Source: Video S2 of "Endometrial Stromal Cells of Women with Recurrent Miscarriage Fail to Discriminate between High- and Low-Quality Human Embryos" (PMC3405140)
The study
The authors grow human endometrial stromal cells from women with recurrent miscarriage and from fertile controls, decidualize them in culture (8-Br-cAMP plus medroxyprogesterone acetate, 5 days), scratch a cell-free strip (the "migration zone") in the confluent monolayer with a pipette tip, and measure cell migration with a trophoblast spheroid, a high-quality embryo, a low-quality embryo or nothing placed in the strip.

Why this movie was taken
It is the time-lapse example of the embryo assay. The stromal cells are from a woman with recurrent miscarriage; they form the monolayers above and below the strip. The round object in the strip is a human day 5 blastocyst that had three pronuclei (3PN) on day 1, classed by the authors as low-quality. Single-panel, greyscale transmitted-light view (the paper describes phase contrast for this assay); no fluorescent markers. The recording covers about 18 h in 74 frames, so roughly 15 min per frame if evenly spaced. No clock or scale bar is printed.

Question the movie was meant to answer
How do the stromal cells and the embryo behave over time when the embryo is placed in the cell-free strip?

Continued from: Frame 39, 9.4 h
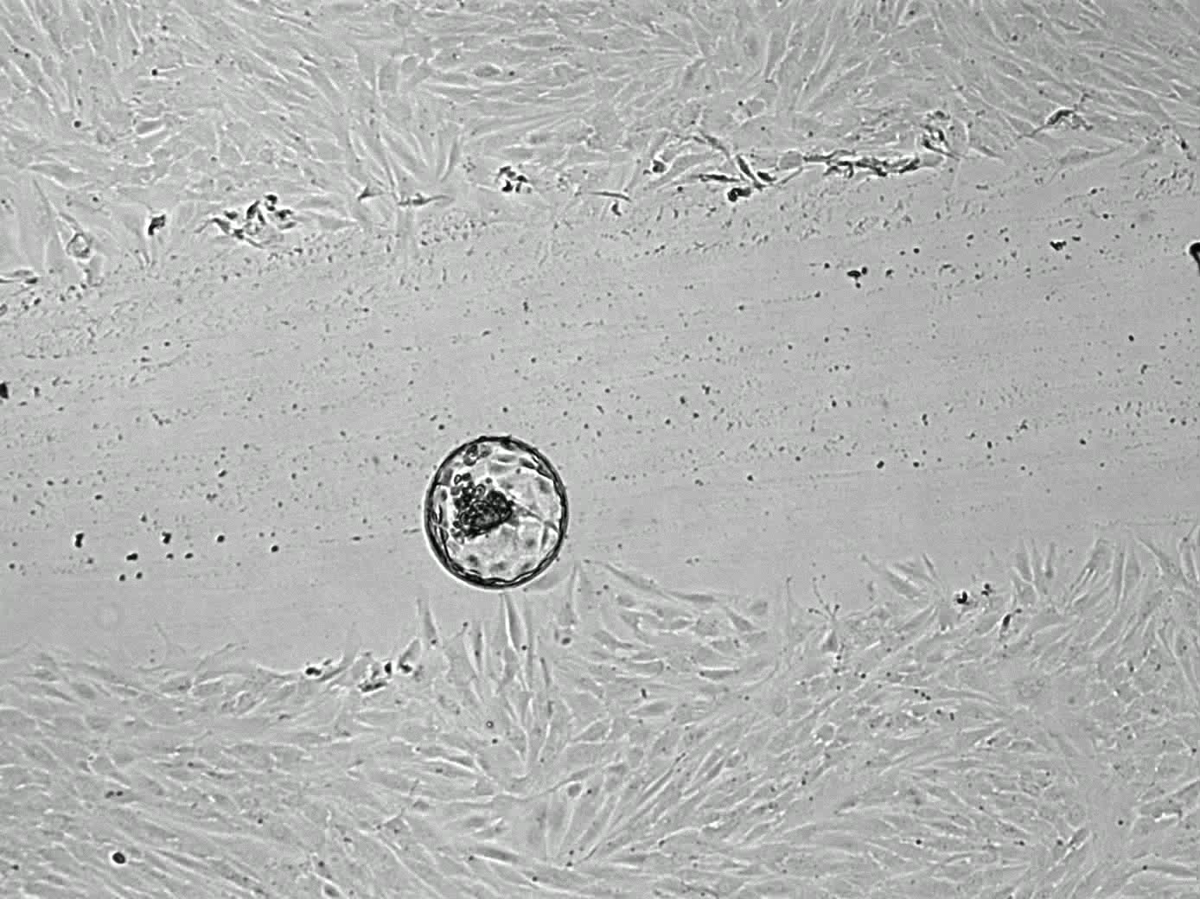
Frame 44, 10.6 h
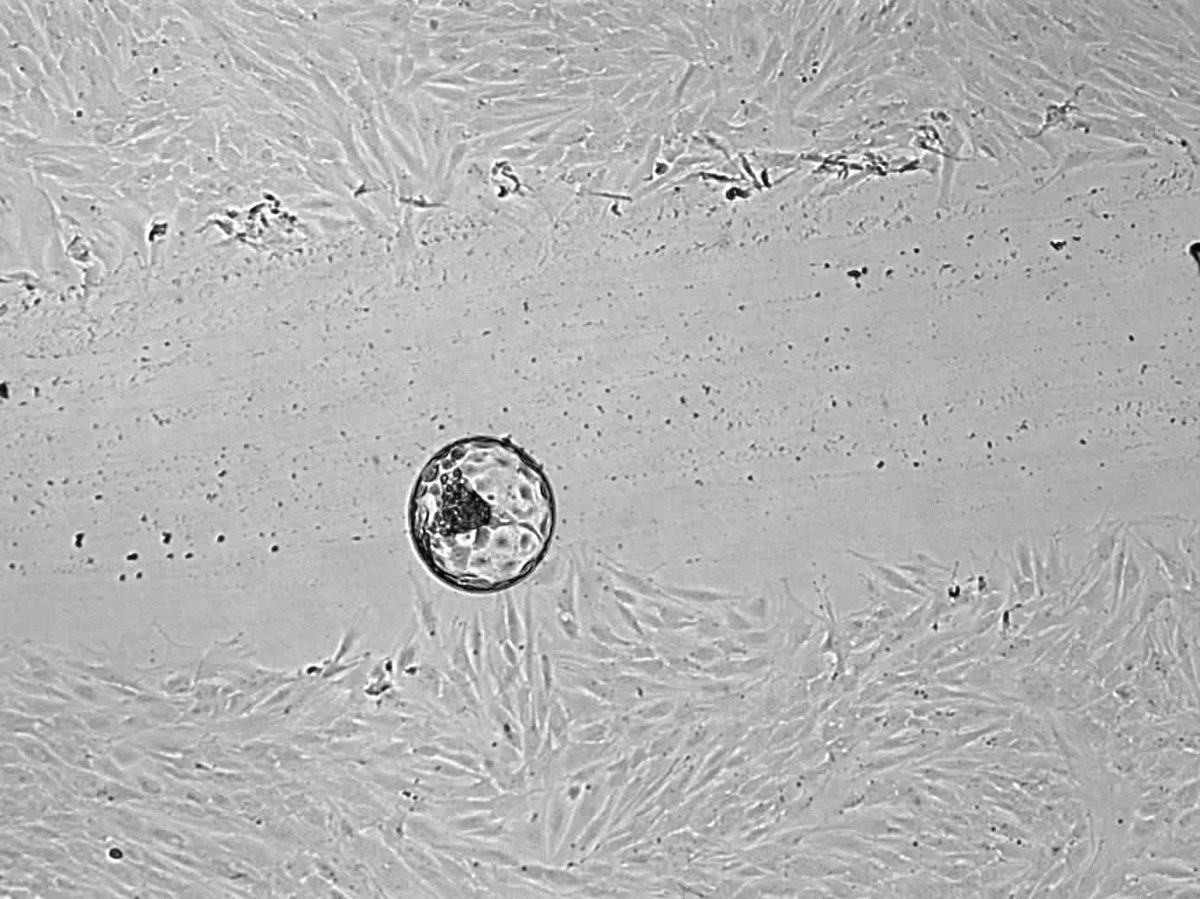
The lower stromal sheet keeps recruiting new leader cells. One frees itself from the scratch debris on the embryo's leading side and by 10.1 h is stretched into a pointed spindle, its forward process aimed into the gap and some debris shifted alongside it. Finer processes also appear farther along this margin, well away from the embryo, so release from crowding still explains the migration. The upper sheet is migrating too: the process opposite the embryo fills out and pushes farther in, and more than two embryo diameters away a new leader extends a long process straight into the gap by 10.1 h, about a quarter of an embryo diameter past the rim.

The blastocyst glides another tenth of its diameter along the wound, away from the lamella, which thins and becomes harder to see. Any contact there was therefore too weak to hold it.

Its diameter grows by about 2%, so the trophectoderm stays sealed and pumping. The presumed inner cell mass looks compact and three-pointed again, with fewer rounded bodies beside it, which weakens my fragmentation idea; recompaction or a slight roll fits better. Strands still link it to the wall.

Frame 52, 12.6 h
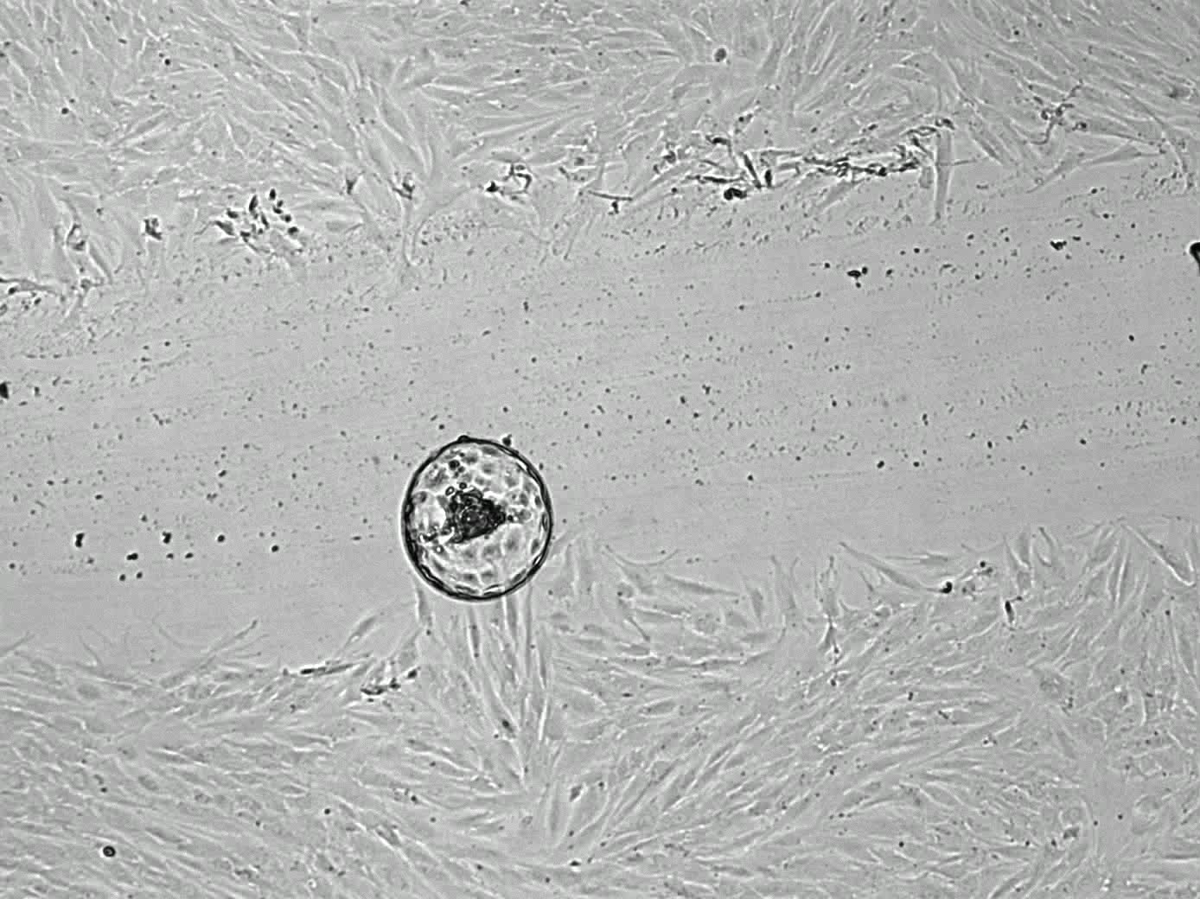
Leader cells from both stromal sheets are now well into the wound. Opposite the embryo, the upper leader thickens and forks at its tip from about 11 h with only modest further gain, probably as actin-rich branches test for adhesion. Another upper leader, more than two embryo diameters away, advances as well, so free space remains a sufficient cue.

On the lower side, the leader ahead of the embryo extends its tip up to the embryo's outline by about 11–12 h, cells stay in narrow bundles beneath the blastocyst, and a broad spread cell meets or overlaps its outline on the trailing side. Scratch debris is drawn into a line alongside the neighbouring leader cells, probably by their traction.

The blastocyst almost stops gliding at about 11 h, as that leader comes up to it, but whether the cell resists it is not shown. Its inner clump shifts toward the middle and a bump comes into view on its rim by about 12 h, suggesting slow rolling in place. Firm attachment therefore remains unproven. The separate body beside the rim from 10.8 h is the debris on the dish, uncovered again. The embryo gains about 4% in diameter, so the trophectoderm still seals and pumps. More of its wall cells are now visible as a mosaic, probably through changed orientation or focus.

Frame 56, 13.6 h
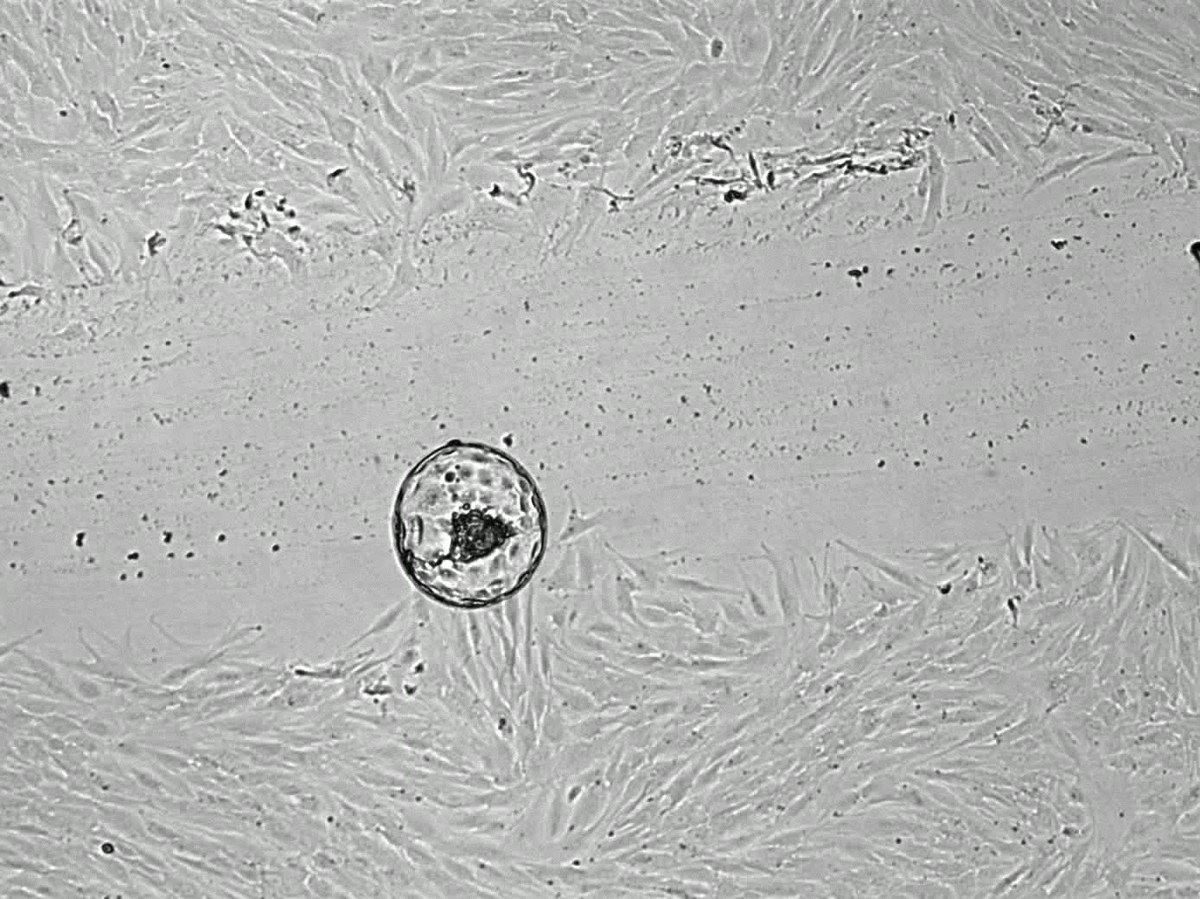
Both stromal sheets are now sending leader cells deeper into the wound, and the lower sheet increasingly flanks the embryo. On its trailing side, a cell spreads several pointed processes beside the blastocyst, probably actin-driven protrusions testing for adhesion. On the other side, a spindle cell beside the scratch debris stretches up to the embryo's outline, although overlap beneath the sphere remains possible. Opposite, the forked upper cell broadens near its tip and gains roughly a tenth of an embryo diameter, probably as cytoplasm flows into its anchored process, while a side branch appears by 13.1 h pointing along the wound. Its leading branch curves away from the embryo, which argues against attraction as its main cue.

The blastocyst shifts slightly toward the lower sheet and along the wound, while its inner clump moves the other way along the wound inside it, so slow rolling continues. It gains about 2% in diameter, so its trophectoderm still seals and pumps. The small body at its edge stays behind on the dish as the embryo moves, so it is debris, not an embryonic bleb.

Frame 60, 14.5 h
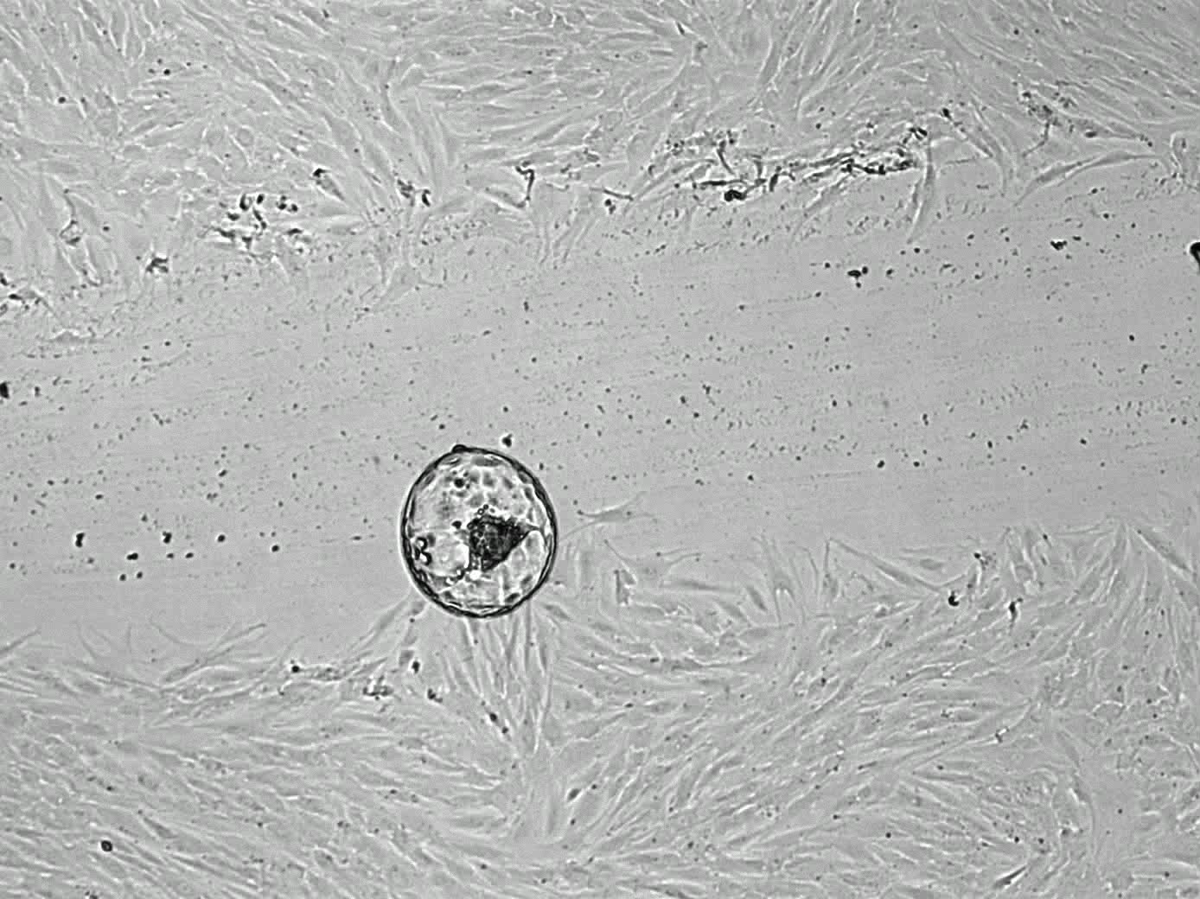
A stromal leader cell is breaking out of the lower sheet beside the embryo. From 13.8 h it turns along the wound and lengthens into open space, its far end advancing away from the blastocyst while a thin process stays near the embryo's outline. It is probably protruding at one end while its rear adhesions release. A touch, if real, has not held the cell, which fits contact-independent migration better than attraction. At the upper front, the forked cell widens at its branch point but its tip gains little, probably as its body follows the anchored process.

The blastocyst drifts about a fifteenth of its diameter toward this cell, opposite to its long earlier glide, so it remains unanchored. Its inner clump now moves the same way and slightly farther, which weakens my simple rolling picture; tension in the strands to the wall could also be reshaping it. Dark rounded bodies appear near the opposite wall at 14.5 h, either displaced cells or fragments, or wall cells newly in view. Expansion is at most 1–2%, but the open cavity shows the trophectoderm is still sealed.

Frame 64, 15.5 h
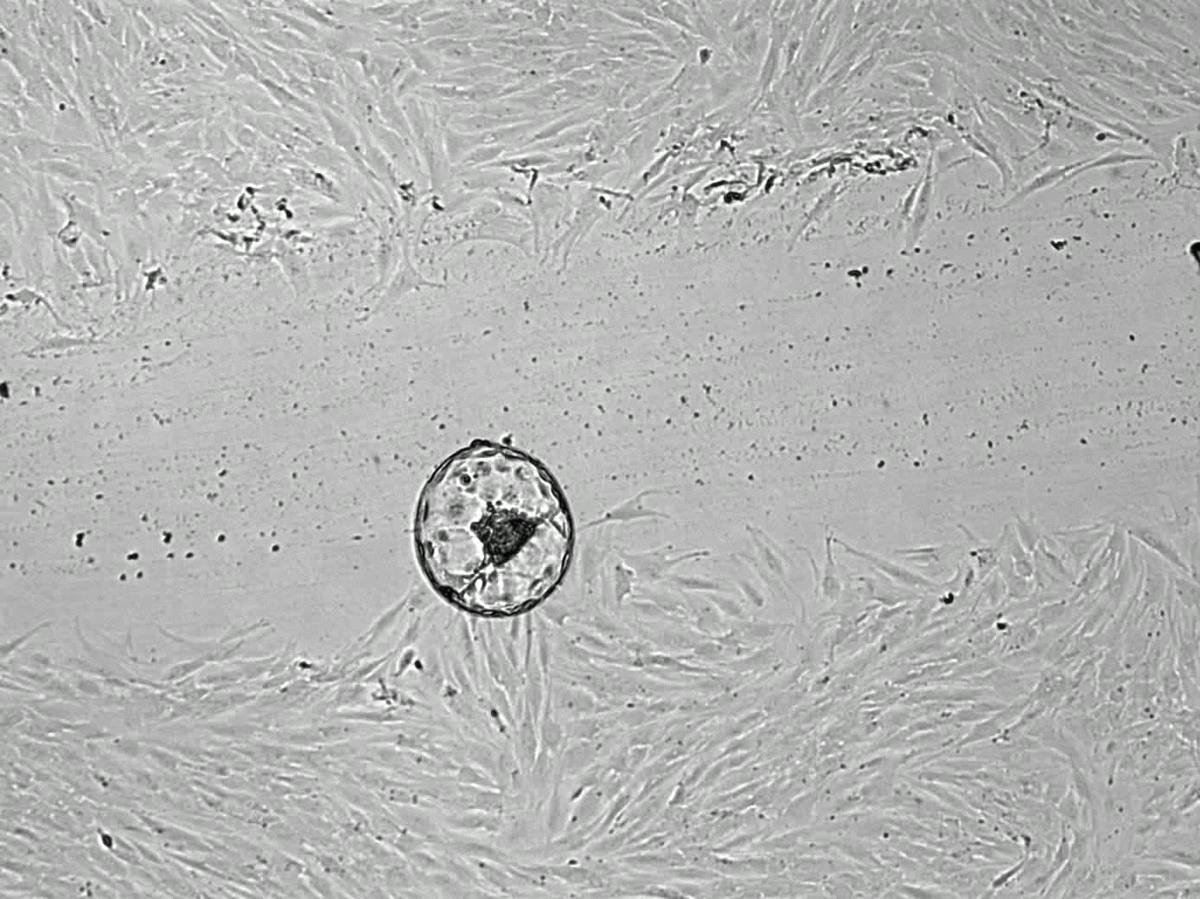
The stromal leader cell beside the blastocyst is now polarized and exploring. Its two prongs, thin at first, fill out by 15.0 h, probably as competing actin-rich protrusions, while it gains at least a tenth of an embryo diameter into open space. Its thin rear process still meets or passes under the embryo's outline. At the upper front, the forked cell spreads into a star between its leading branch and the side branch it already had, but neither tip gains much, suggesting it is testing directions before moving its body. The upper leader far from the embryo keeps lengthening into the gap.

The blastocyst drifts about a tenth of its diameter in the same direction as the lower leader cell. Traction from that cell is possible, but slow currents would do the same, so attachment remains unproven. The embryo gains about 2% in diameter, so its trophectoderm is still sealed and pumping.

The dark bodies near the wall flatten and fade by about 15 h, making lasting fragmentation less likely. A strand from the presumed inner cell mass to the wall sharpens, probably a cell bridge pulled taut by expansion, or turned into view.

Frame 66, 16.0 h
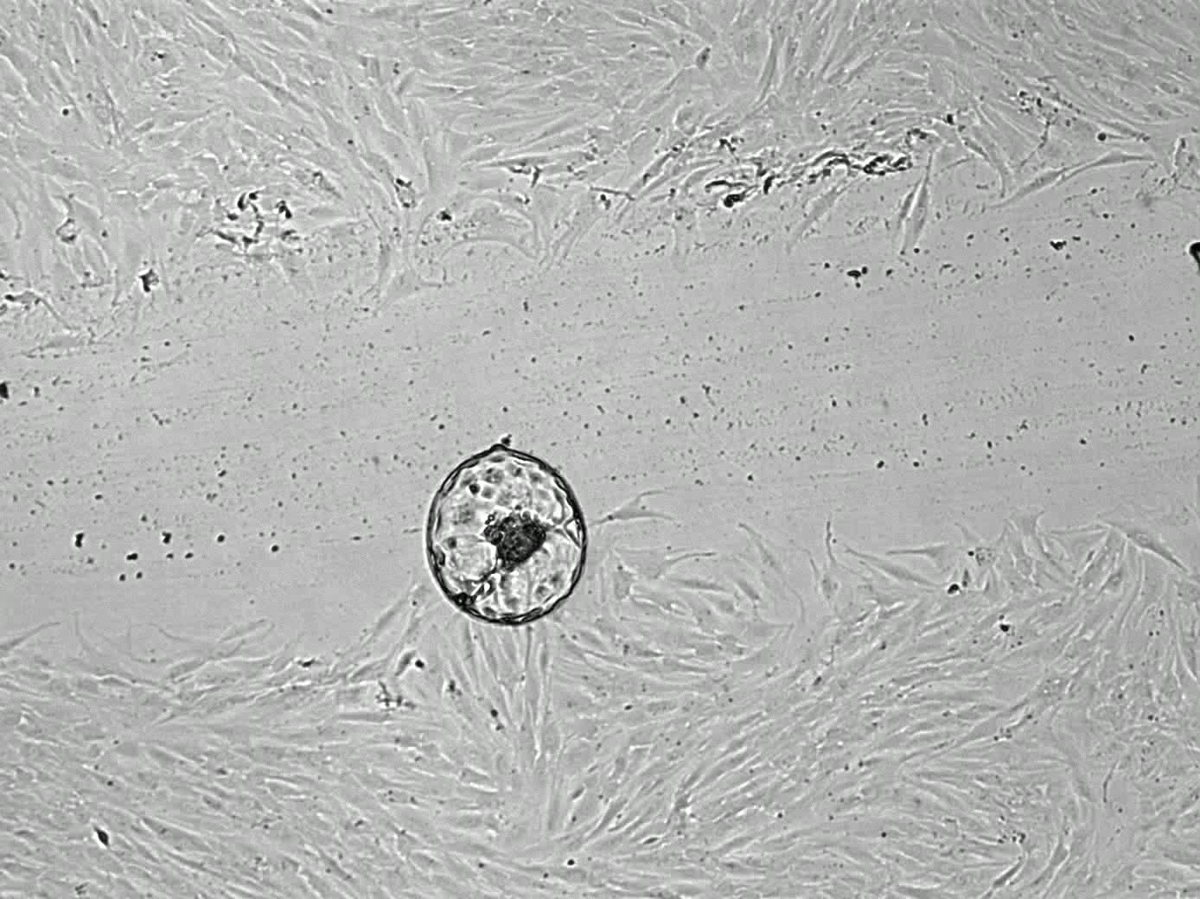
The blastocyst is still adrift, and its presumed inner cell mass is rounding up. By 16.0 h the tapered end that fed the strand toward the lower wall has shortened, leaving a looser, looped strand and a darker clump where it meets the wall. Cell cohesion or cortical contraction probably drew the mass together as that bridge slackened or partly detached, which weakens my idea of a strand pulled taut by expansion; a slight turn could contribute. Strands on the opposite side persist. Expansion is about 1%, near the measurement limit, but the open cavity shows the trophectoderm still holds fluid.

The embryo moves about a thirteenth of its diameter toward the lower leader cell. A bump on its rim travels somewhat farther, reaching debris fixed to the dish, which suggests slight turning. The leader cell barely advances while its rear process still meets the embryo's outline, so traction is possible but unproven. The forked upper cell gains no ground and its tip may have withdrawn slightly, as expected of an exploratory protrusion that failed to stabilize.

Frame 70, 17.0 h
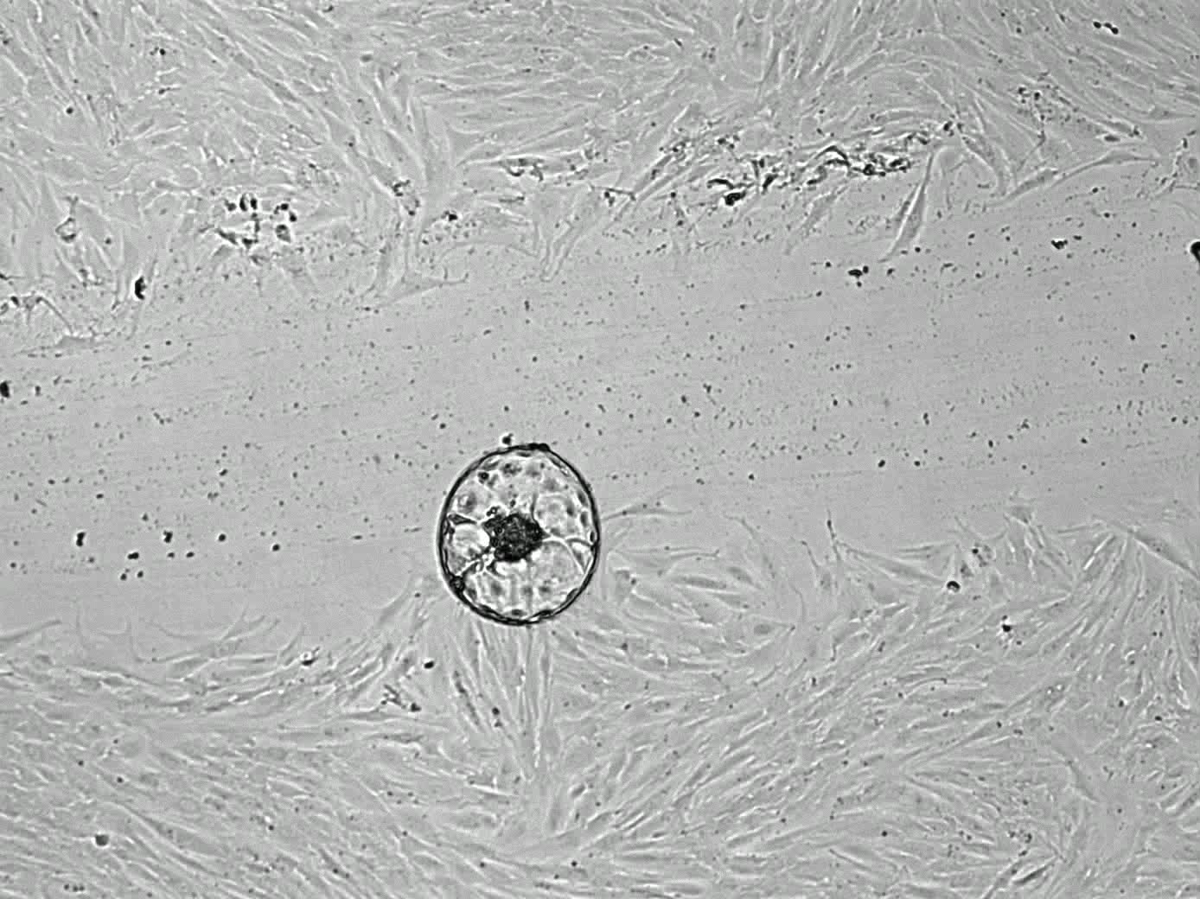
The blastocyst is turning and creeping, so it is still not firmly anchored. It moves about a fourteenth of its diameter toward the lower leader cell. The bump on its upper rim passes debris fixed to the dish, while the dark wall cells at its lower side swing upward. Both turn by roughly 20°, mostly after 16.3 h and partly while the embryo hardly travels. The inner clump barely moves relative to the dish, so some roll probably accompanies this turn.

The presumed inner cell mass still looks rounded, but a strand again runs straight to the lower wall, weakening my idea that this bridge partly detached. Other strands now radiate more clearly, probably through the changed view. The embryo gains a further 1–2% in diameter, so its trophectoderm is still sealed and pumping.

The lower leader cell narrows and gains about a fifteenth of an embryo diameter at one prong, its rear still meeting or underlying the embryo's outline. Traction could contribute, but slow currents remain sufficient. The forked upper cell lengthens its side branch along the wound by about an eighth of an embryo diameter rather than toward the embryo, again favouring free space as its cue.

